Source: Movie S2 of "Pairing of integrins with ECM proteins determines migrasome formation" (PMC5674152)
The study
Migrasomes are large vesicles that grow on the tips or intersections of retraction fibers, the thin strands at the rear of migrating cells. The fibers eventually break and the migrasomes are left behind. The authors ask what part integrins, the receptors that link cells to the ECM, play in migrasomes, using cultured cells on different ECM proteins.

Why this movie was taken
It follows an integrin and a known migrasome marker together in live cells. Normal rat kidney (NRK) cells express TSPAN4-mCherry (red, the migrasome marker) and integrin α5-GFP (green; α5β1 binds fibronectin); overlap looks yellow. Cells are on a fibronectin-coated chamber. Single merged panel, time-lapse, 8 min between images according to the S2 caption; no clock or scale bar visible.

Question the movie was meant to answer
Where is integrin α5 compared with TSPAN4 in migrating cells and the structures behind them, and does this change over time?

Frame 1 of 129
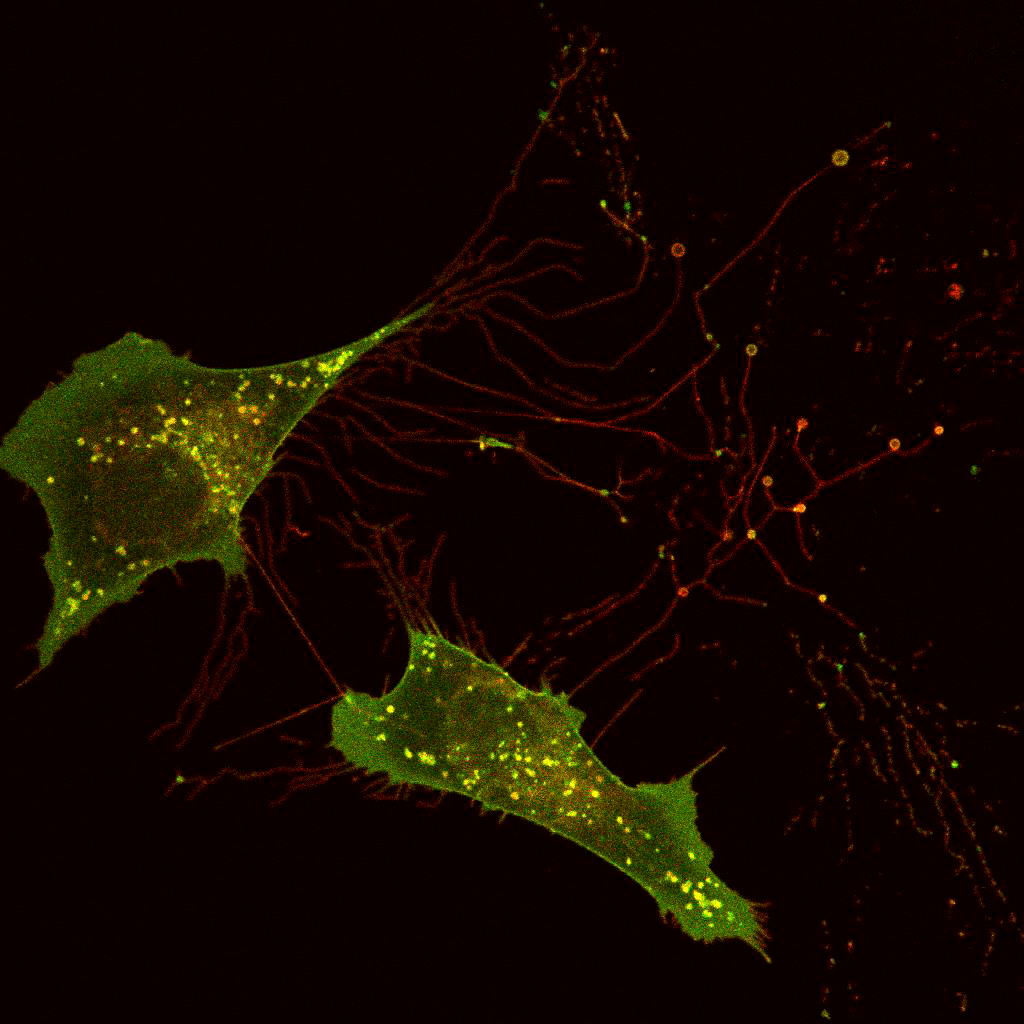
Two NRK cells are crawling over fibronectin, and the membrane they have left behind records where they have been. A migrating cell grips the matrix through integrins such as α5β1, pushes its front forward and pulls its rear in. Where the rear stays anchored, membrane is drawn into retraction fibers, and migrasomes swell on their tips and branch points. In other work, TSPAN4 gathers in migrasomes and helps them form. The experiment asks whether integrin α5 travels into these structures too, and when.

At this moment the upper cell is polarized, with a broad lamella facing away from a tapered tail and a fan of long fibers, so it has probably been moving away from them. Integrin α5 dominates over the cell bodies, while TSPAN4 dominates along most fibers; merged brightness cannot give absolute amounts. Both proteins share many intracellular puncta, probably endosomes or lysosomes carrying internalized membrane. Migrasomes already sit at fiber tips and junctions, some as hollow rings as expected for vesicles with labelled membrane. Their content varies: some carry both proteins, others mainly TSPAN4. Small integrin-rich spots also mark some fibers and may be adhesion sites. Farther out, beaded, broken trails suggest older fibers already fragmenting, so this network spans several ages.

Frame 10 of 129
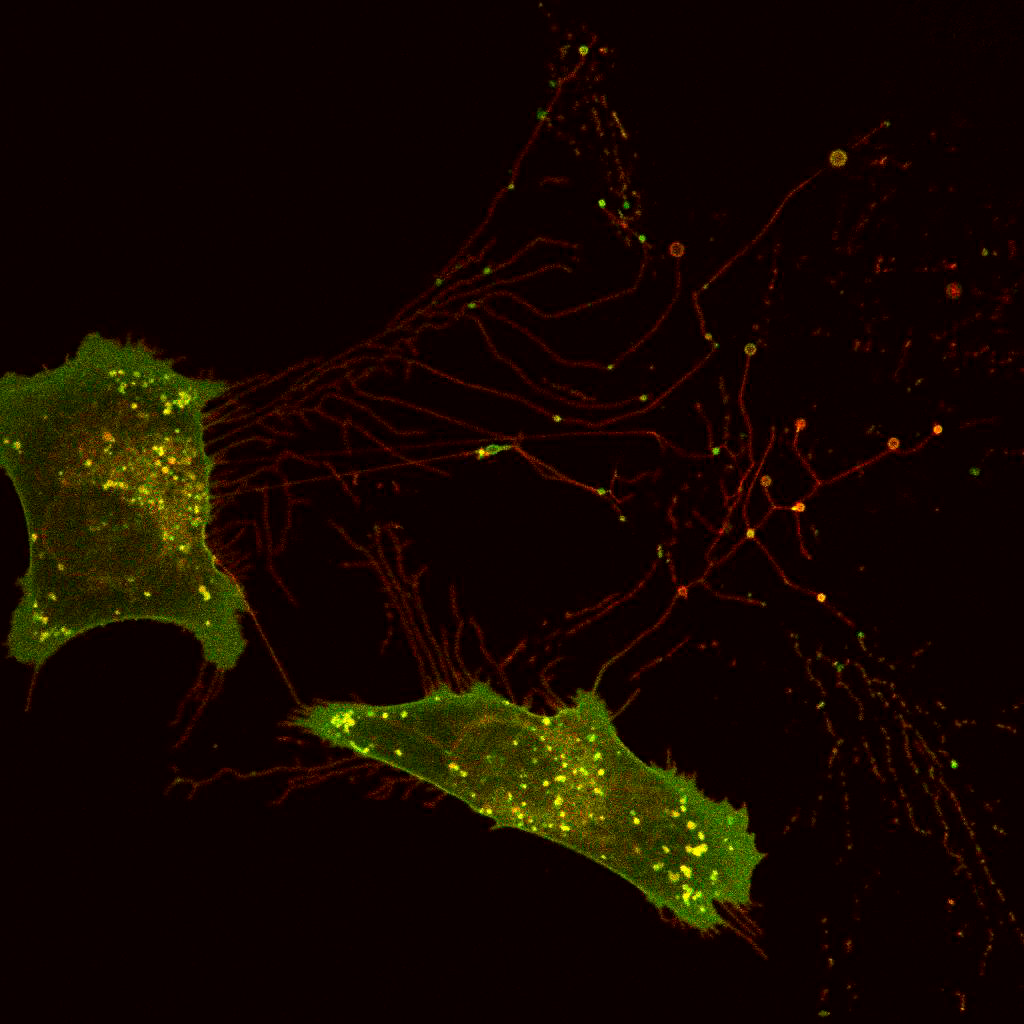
The upper cell has pulled in its tail, converting the trailing membrane into retraction fibers. The taper was shortening midway and is now gone, replaced by a blunt rear edge from which many TSPAN4-labelled fibers run back along the tail's former path. The older distal fibers and their bends barely moved, so they are probably anchored to fibronectin while actomyosin contraction draws the body away. The lower cell likewise withdrew a side protrusion, leaving parallel fibers, while broadening its opposite end.

Already while the tail was shortening, integrin α5 began to concentrate into small spots on fibers that had looked nearly uniform, mostly at bends, junctions and tips, and more appeared once the tail was in. The most advanced, at the far tip of the longest upper fiber, was bright by midway and is now a rounded body carrying both markers, probably a young migrasome. The others could be adhesion sites or migrasome precursors; whether they swell will help decide. Most larger, older migrasomes hardly changed, so local integrin enrichment is occurring mainly on the fibers. One small TSPAN4-rich migrasome in the old network did collapse early, leaving a faint patch.

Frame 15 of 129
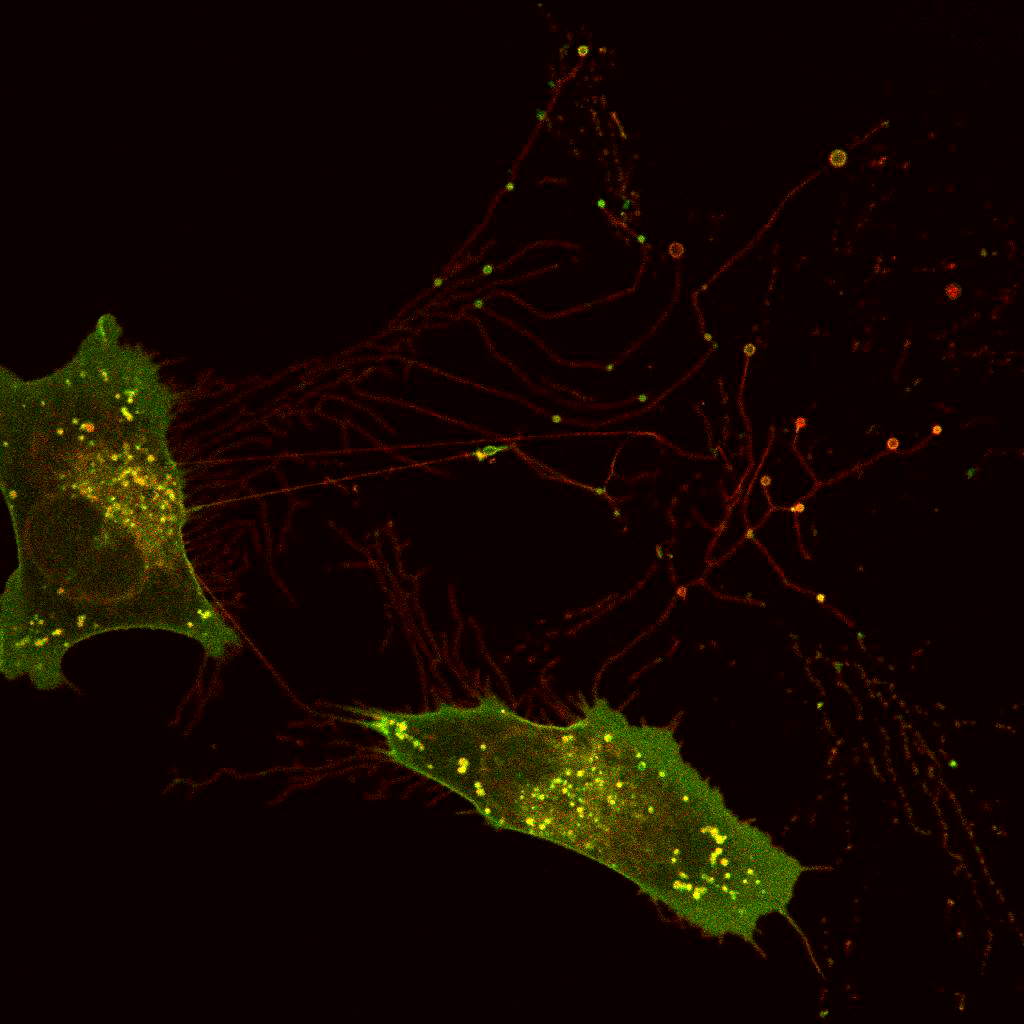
The integrin α5 spots on the upper cell's fibers are starting to look like young migrasomes. Several at bends, junctions and tips are now rounder and slightly larger while holding nearly the same positions, which favours the migrasome-precursor reading over flat adhesion sites. They remain integrin-dominated, so α5 may be concentrating there before much TSPAN4 does. Not every spot progresses: one bright spot near the old branched network has gone, perhaps through detachment or dispersal. Most older TSPAN4-rich migrasomes barely changed, but the dual-labelled one at the central junction of that network deflated, losing more than a quarter of its TSPAN4 signal and over a third of its α5 while its fibers stayed connected.

Meanwhile both cells keep moving apart and making fibers. The upper cell's rear has retreated, exposing short, branched fibers that still lack obvious integrin spots, consistent with enrichment lagging behind fiber formation. Two long fibers run straight to its edge, one from a small pulled-out cone of membrane, suggesting tension. The lower cell has advanced its broad front and withdrawn its narrow tail into integrin-rich spikes, lengthening the strand between the cells.

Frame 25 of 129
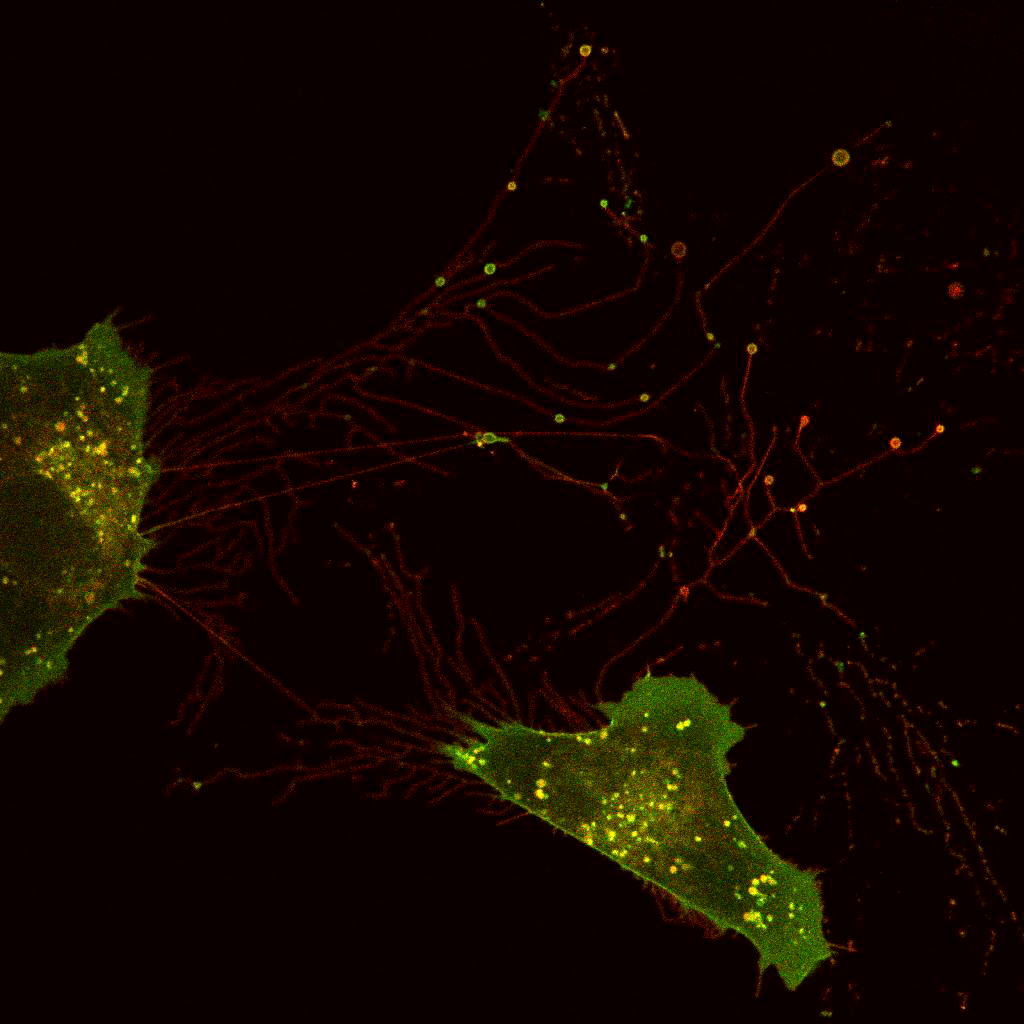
The integrin α5-rich spots are maturing into migrasomes. Several on the upper cell's fibers have swollen, while staying in place, into small rings with labelled rims and dimmer centres, as expected of vesicles, which strengthens the precursor reading. Most rims remain α5-dominated, but one on the longest upper fiber has shifted toward TSPAN4, so TSPAN4 may be joining sites where α5 gathered first. An irregular α5-rich membrane remnant on a taut fiber has also rounded up and now touches the neighbouring fiber. Some structures are lost: a bright dual-labelled migrasome on the older network held until late in the interval, then left only a faint remnant, probably by detaching or rupturing.

The upper cell drew a trailing corner into a spike, then withdrew it, lengthening the strand toward its neighbour. The lower cell pushed out a second lamella while still advancing its first, so two fronts may now compete as its tail keeps shedding fibers; one older fiber there has gained an α5-rich spot.

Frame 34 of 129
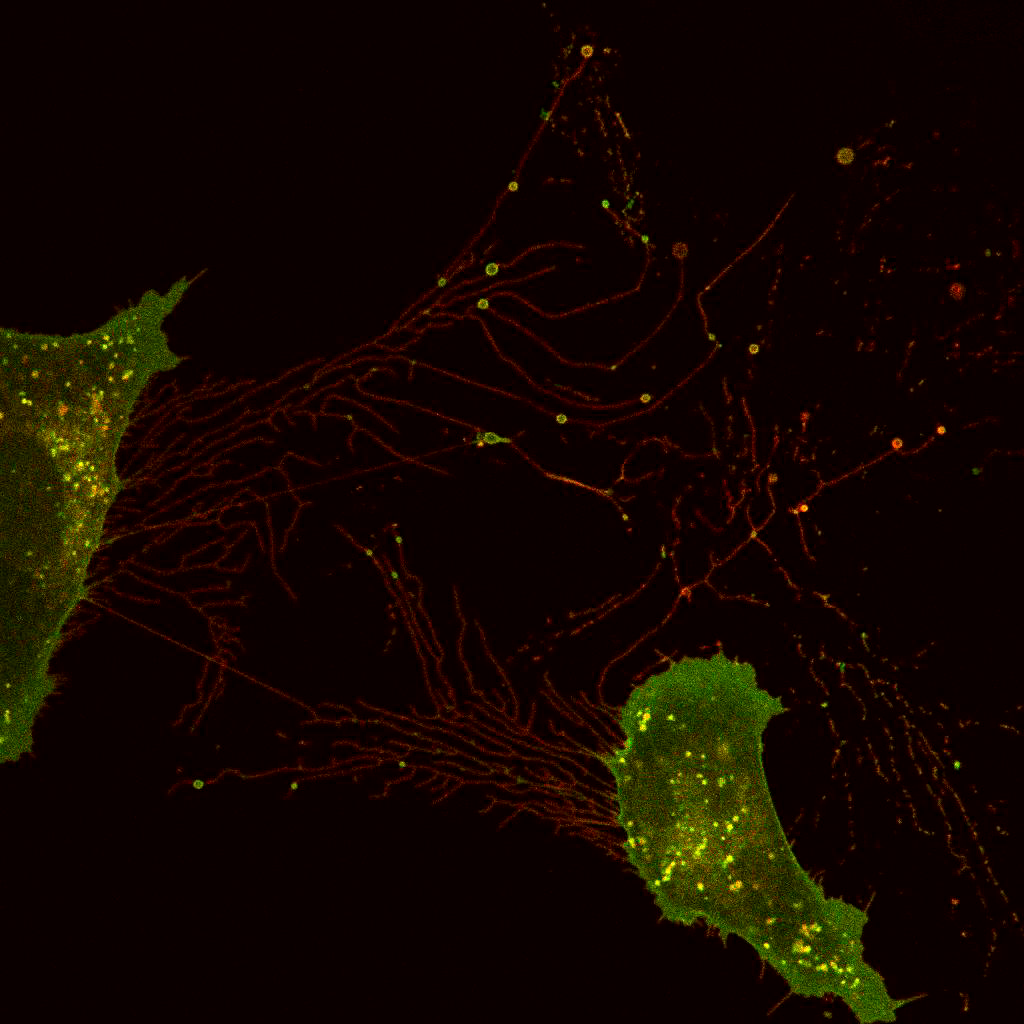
Older retraction fibers are now breaking, leaving migrasomes behind. The large dual-labelled migrasome at the far end of one long fiber was still connected midway; the adjoining strand has since vanished, yet the vesicle shifted by only about a fifth of its own width, so it probably has its own hold on fibronectin. Another migrasome on the old network lost its fiber the same way. One of the upper cell's two taut fibers has also gone, and slack, curled membrane now lies near its far end, consistent with snapping and recoil under the cell's pull.

The lower cell steadily withdrew its α5-rich tail, leaving a broad fan of fibers while its two fronts persisted. On its older fibers, new α5-rich spots have appeared and one earlier spot has swollen into a ring, repeating the delayed enrichment seen behind the upper cell. The ring that had gained TSPAN4 has kept that signal, but its α5 rose by nearly a fifth, so its balance has swung back slightly toward α5; both proteins may still be arriving. The upper cell has extended a pointed protrusion from its trailing corner.

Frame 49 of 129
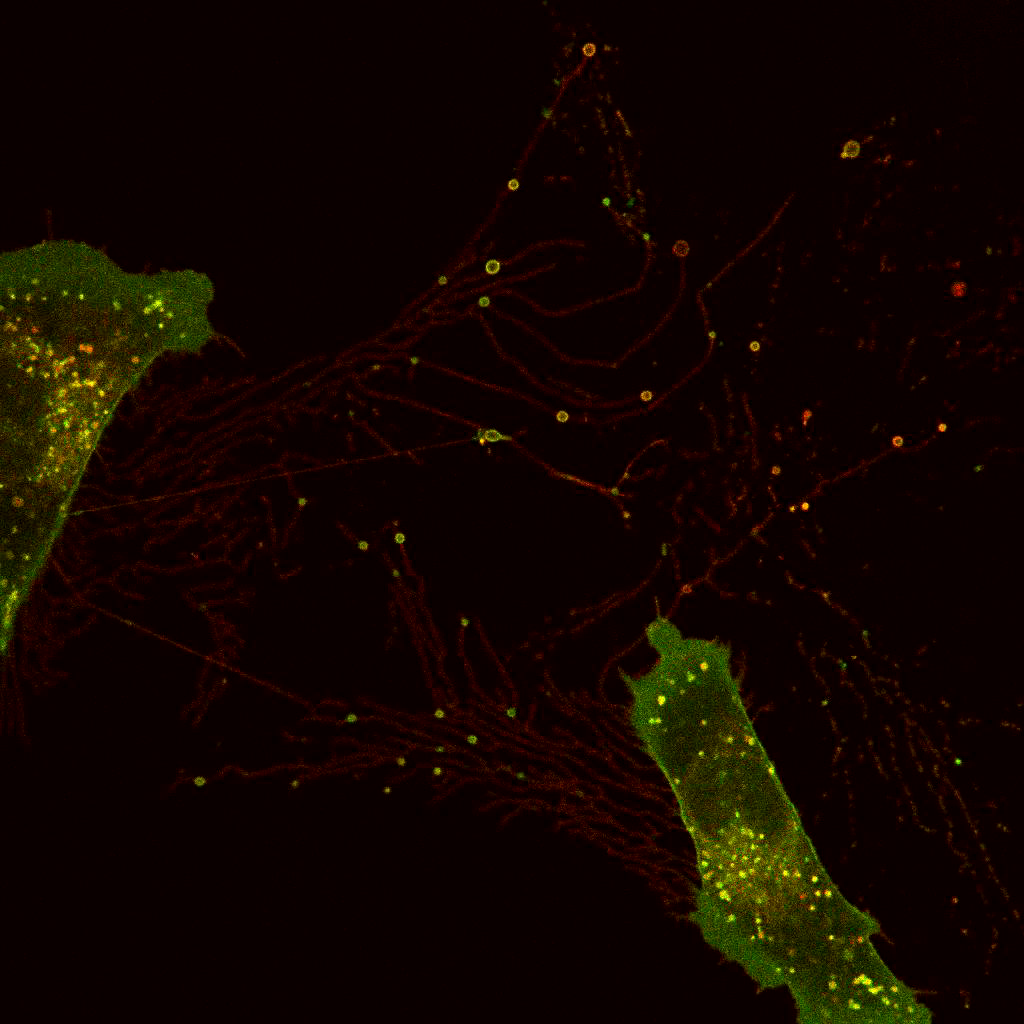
The wave of delayed integrin α5 enrichment has now reached the lower cell's fan of retraction fibers. New α5-rich spots accumulated step by step, mostly on older fibers away from the cell, while the newest fibers along its edge remain nearly bare. This supports a lag set by fiber age. One spot at a tip above the fan has swollen into a clear ring, probably a growing migrasome.

Several established rings persist in place, and a few, including the one at the far tip of the longest upper fiber, look more TSPAN4-rich. At that tip α5 fell by about a quarter while TSPAN4 fell by only a tenth. The balance of the two markers in the upper cell body did not change, so unequal bleaching does not explain the shift, and ageing migrasomes may really change composition.

The upper cell spread its pointed protrusion into a lamella while withdrawing its lower rear into fibers. A straight fiber swung with its edge, pivoting on the distant α5-rich remnant, as expected under tension. The lower cell narrowed and elongated as its flank retracted; its upper front shrank to small, changing lobes, so the opposite front may be winning.

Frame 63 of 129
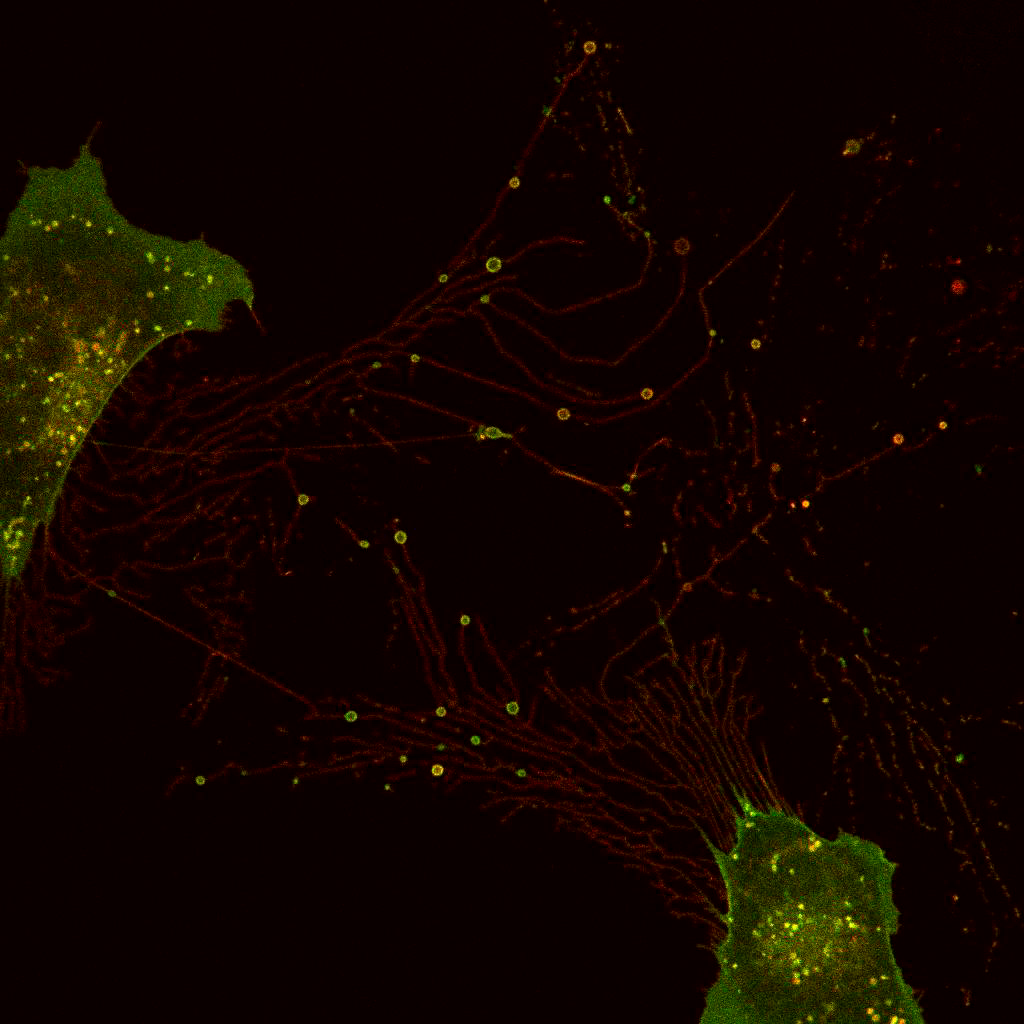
The lower cell has settled its competition between fronts: the upper one collapsed into an α5-rich, tapered tail, which then retracted quickly late in the interval. Its cell body has become blunt-ended, leaving a new fan of nearly parallel fibers. Rear contraction probably outpaced release of the adhesions, drawing membrane out between anchored points. Most new fibers are TSPAN4-dominated and lack α5 spots, again supporting a delay before enrichment, although the strand left by the tail tip carries more α5.

On the older fan, several α5 spots have swollen in place into rings, so that wave is now reaching the migrasome stage. One has become bright in both markers, but other rims remain α5-dominated, so maturation is not uniform. Some older bodies are failing: a TSPAN4-rich one near the old network has almost gone, and the large detached dual-labelled migrasome has lost its clear ring, perhaps by rupture or collapse.

The upper cell extended a new protrusion and withdrew its lower rear; its taut fiber again swung with the edge.

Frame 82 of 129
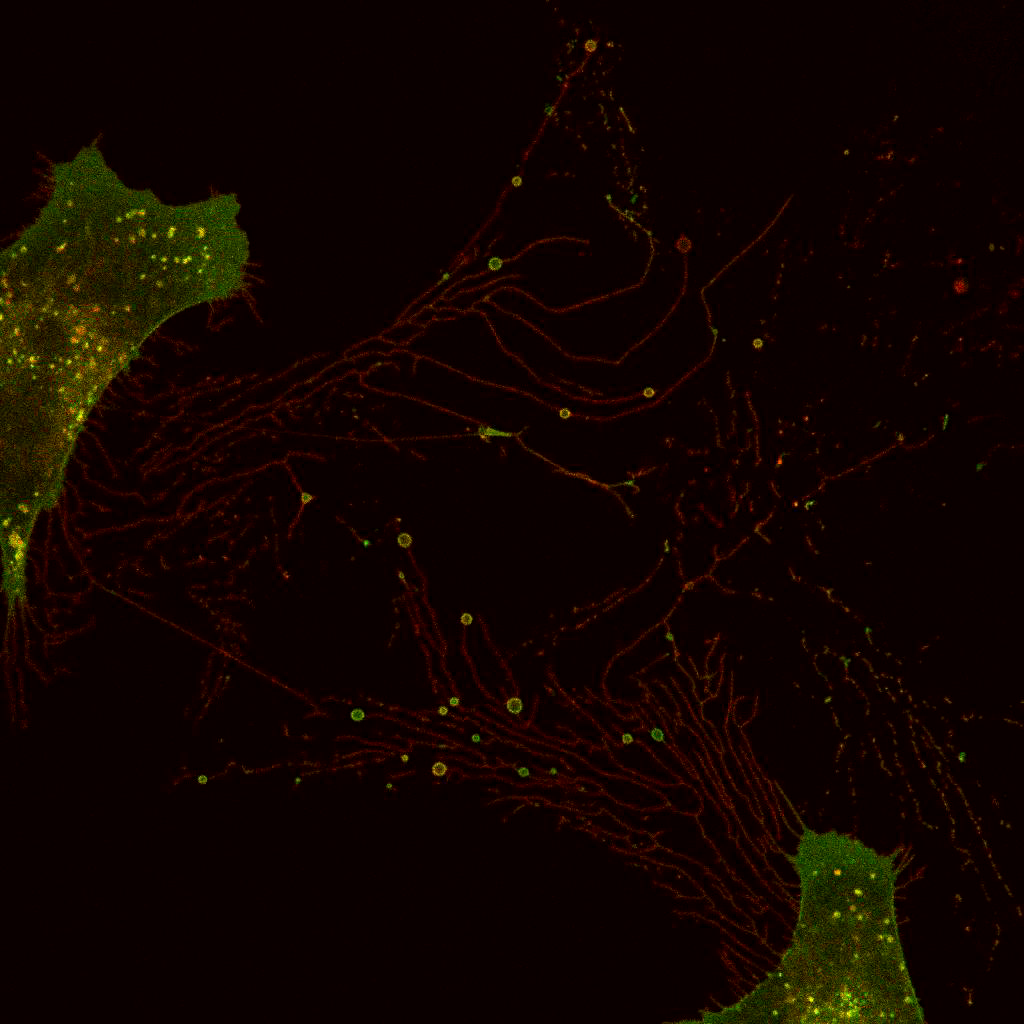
Migrasome birth and loss are now running side by side. The lower cell's fan of parallel fibers, nearly bare when shed, gained an α5 spot midway and now carries two α5-rich rings well behind the retreating cell edge, again fitting a delay set by fiber age. On its older fan another ring has appeared, and several established ones have swollen in place.

Older vesicles are failing. Two rings on the upper cell's fibers faded away, the large detached migrasome collapsed in place to a small spot that still carries both markers, and two dual-labelled ones on the old network persisted until late, then were lost abruptly. Some failures left small or irregular α5-rich residues, perhaps integrin-bearing membrane still gripping fibronectin after rupture.

The upper cell broadened its side protrusion into a lamella, with little net travel. Its swinging taut fiber no longer reaches the cell, so it probably broke or released near the cell body, while its α5-rich anchor stayed put.

